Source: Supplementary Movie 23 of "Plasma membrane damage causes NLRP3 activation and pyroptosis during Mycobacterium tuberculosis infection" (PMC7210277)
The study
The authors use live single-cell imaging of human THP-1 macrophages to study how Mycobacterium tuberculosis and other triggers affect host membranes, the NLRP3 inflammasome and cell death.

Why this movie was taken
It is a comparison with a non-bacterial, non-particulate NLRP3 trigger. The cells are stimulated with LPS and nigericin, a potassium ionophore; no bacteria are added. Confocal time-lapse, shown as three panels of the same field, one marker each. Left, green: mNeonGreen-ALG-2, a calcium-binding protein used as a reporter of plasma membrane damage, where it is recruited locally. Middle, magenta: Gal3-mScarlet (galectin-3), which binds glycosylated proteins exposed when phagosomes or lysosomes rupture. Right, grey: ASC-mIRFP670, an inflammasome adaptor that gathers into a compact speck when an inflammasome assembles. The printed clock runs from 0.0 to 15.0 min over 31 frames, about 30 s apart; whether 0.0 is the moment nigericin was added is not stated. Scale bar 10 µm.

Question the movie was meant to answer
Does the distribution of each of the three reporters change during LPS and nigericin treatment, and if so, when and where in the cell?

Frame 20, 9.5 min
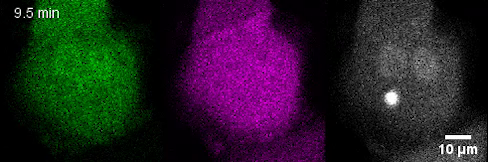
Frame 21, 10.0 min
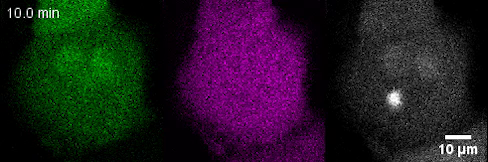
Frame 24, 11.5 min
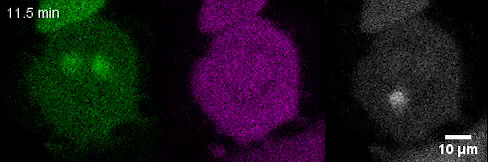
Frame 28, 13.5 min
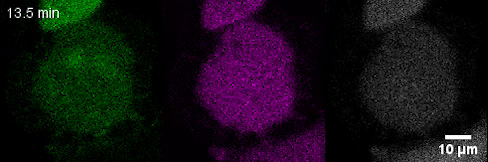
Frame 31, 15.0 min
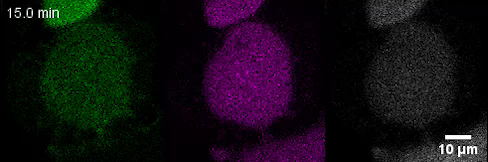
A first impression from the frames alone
A faint ALG-2 layer stays at the former cell outline, where galectin-3 and ASC almost vanish. Seen: as the cell body withdraws, weak grainy ALG-2 remains outside it out to roughly the old footprint and persists to the end, while galectin-3 and ASC are nearly absent there (notes: ALG-2 about 15-20% of its cytosolic level, galectin-3 about 3-5%). Established: ALG-2 binds its partners and membranes in a calcium-dependent way. Inference: the cell leaves behind, or balloons out, calcium-exposed membrane that holds ALG-2 and has lost soluble protein. This would be diffuse plasma membrane injury downstream of the inflammasome, unlike a local ALG-2 patch. Autofluorescence in the shorter-wavelength channel, channel-specific background or display scaling remain alternatives.

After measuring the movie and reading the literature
Dying macrophage leaves a faint three-protein halo
In two of two movies where an ALG-2-labelled macrophage shrinks after lysis, a faint layer stays on the ground it used to cover, containing all three labelled proteins but relatively more of the membrane-damage marker ALG-2; why ALG-2 is over-represented is untested.

What cannot be settled comes first: no movie of the paper carries a membrane dye, calcium-dead ALG-2 or untagged mNeonGreen beside this reporter set, so the proposed cause, calcium-exposed membrane holding ALG-2, is untested.

What is seen: the macrophage forms an ASC speck at 8.5 min, loses signal from about 10 min, then shrinks. A grainy halo remains out to about the old outline until the end. It is in all three channels with the same structure. After correcting a 1-2 pixel panel offset, the left halo holds 16% of body level for ALG-2, 4.6% for galectin-3 and 6.5% for ASC; the right 15, 8 and 10%. ALG-2 is enriched over galectin-3 3.5-fold left and 1.8-fold right. At matched galectin-3 the same cell's edge before death shows no such enrichment, so blur does not create it. 'Almost vanish' overstates the loss of the other two.

Repeat: the imiquimod cell shows a halo with 2.2-2.7-fold enrichment and the same before-after contrast. That makes 2 of 2 cells with measurable vacated ground, 2 of 4 ALG-2 movies; silica and Mtb show no clear halo.

Against a special ALG-2 response: the main cell's own body kept less ALG-2 than galectin-3; the Mtb ghost kept 14.5% ALG-2 and 31% galectin-3; ASC is also enriched over galectin-3 in the halo; and nigericin cells with ASC-mNeonGreen and no tagged ALG-2 leave a green footprint of about 7%. For it: silica cytoplasm kept 67% ALG-2 and 53% galectin-3, and galectin-3 drains from the left halo faster than ALG-2. Autofluorescence alone is unlikely: a full-thickness neighbour dim in ALG-2 is less green than the thin halo, and an Mtb cell with ASC-GFP has no green rim (weak).

The best explanation is a thin pyroptotic remnant from which proteins leave unequally. ALG-2 does bind acidic membranes with calcium, but unequal leakage fits too.

The paper states only that no ALG-2 or galectin-3 recruitment preceded inflammasome activation; Supplementary Fig. 7d shows this cell with the halo invisible, and Supplementary Fig. 2a a dead nigericin cell by electron microscopy without ALG-2. Its claim stands, since the halo follows lysis. The nearest paper opened describes filopodia-crowned pyroptotic corpses. What remains new is modest: relative ALG-2 enrichment in such a remnant in two cells.

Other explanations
(Probabilities are for contributing, not exclusive.) 1) Generic unequal leakage by protein size, oligomer state or location, without calcium binding, 0.4. For: ASC also exceeds Gal3 in the main-movie halo (1.2-1.4x); a Movie 7 footprint without tagged ALG-2; opposite ranking in Movie 20. Against: Movie 22 cytoplasm keeps more ALG-2 (67%) than Gal3 (53%), though that region may include other structures. 2) Green autofluorescence of the remnant, 0.15. For: Movie 7 retains about 7% of pre-death green at the end, close to the 8% here. Against: the full-thickness lower neighbour, dim in ALG-2 and bright in Gal3, reads 4.5 green while the thin halo reads 8 (it may itself carry some ALG-2); Movie 9's vacated rim is at floor in green (dimmer display, so weak). 3) Display floor, pedestal or nonlinear mapping, 0.1. For: ALG-2 and ASC clipped to zero in empty ground, Gal3 has a pedestal. Against: clipping lowers ALG-2; ratio 2.2-3.9 for any pedestal 0-3. 4) Out-of-focus light or misregistration as sole cause: rejected by registered matched-Gal3 comparison in both cells. 5) Material from the upper neighbour: possible at top right, not left, and not in Movie 24.

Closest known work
Nearest: PMC11695261 (opened): nigericin-treated macrophages rupture asymmetrically and leave a partial corpse crowned with stable F-actin filopodia that extend its footprint; GSDMD- and calcium-dependent. Same: remnant around the corpse after lysis. Differs: F-actin and PIP2 probe; no ALG-2 or galectin-3 comparison. Left as new: relative ALG-2 enrichment in such a remnant, in two cells. PMC9754625 (opened): ballooned membranes with glycine or without NINJ1. PMC10611922 (opened): soluble proteins leave pyroptotic corpses regardless of size, organelles stay. PMC10907313 (opened): calcium-dependent ALG-2 binding to acidic membranes, not in dying cells. PMC13345548 (opened): calcium-calpain-ALIX axis in pyroptosis; no ALG-2 halo in passages read. PMC6150531, PMC6491720, PMC9436306: not opened, search results only, ALG-2 in membrane repair. Searches found no report of ALG-2 on pyroptotic remnants, limited to open titles and abstracts.

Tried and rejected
Misregistration corrected; result survives. Unregistered matched-intensity comparison superseded by a check. Movie 24 background: first profile and one corner in a check gave negative Gal3, because that corner contains neighbouring material; two clean corners agree. Upper neighbour's vacated ground as independent control: not usable, the remnant may overlap it. Movie 9 as a green-without-ALG-2 control: halo absent, but dim display and a small rim make this weak. Calcium, membrane and mutant tests cannot be run on these files.

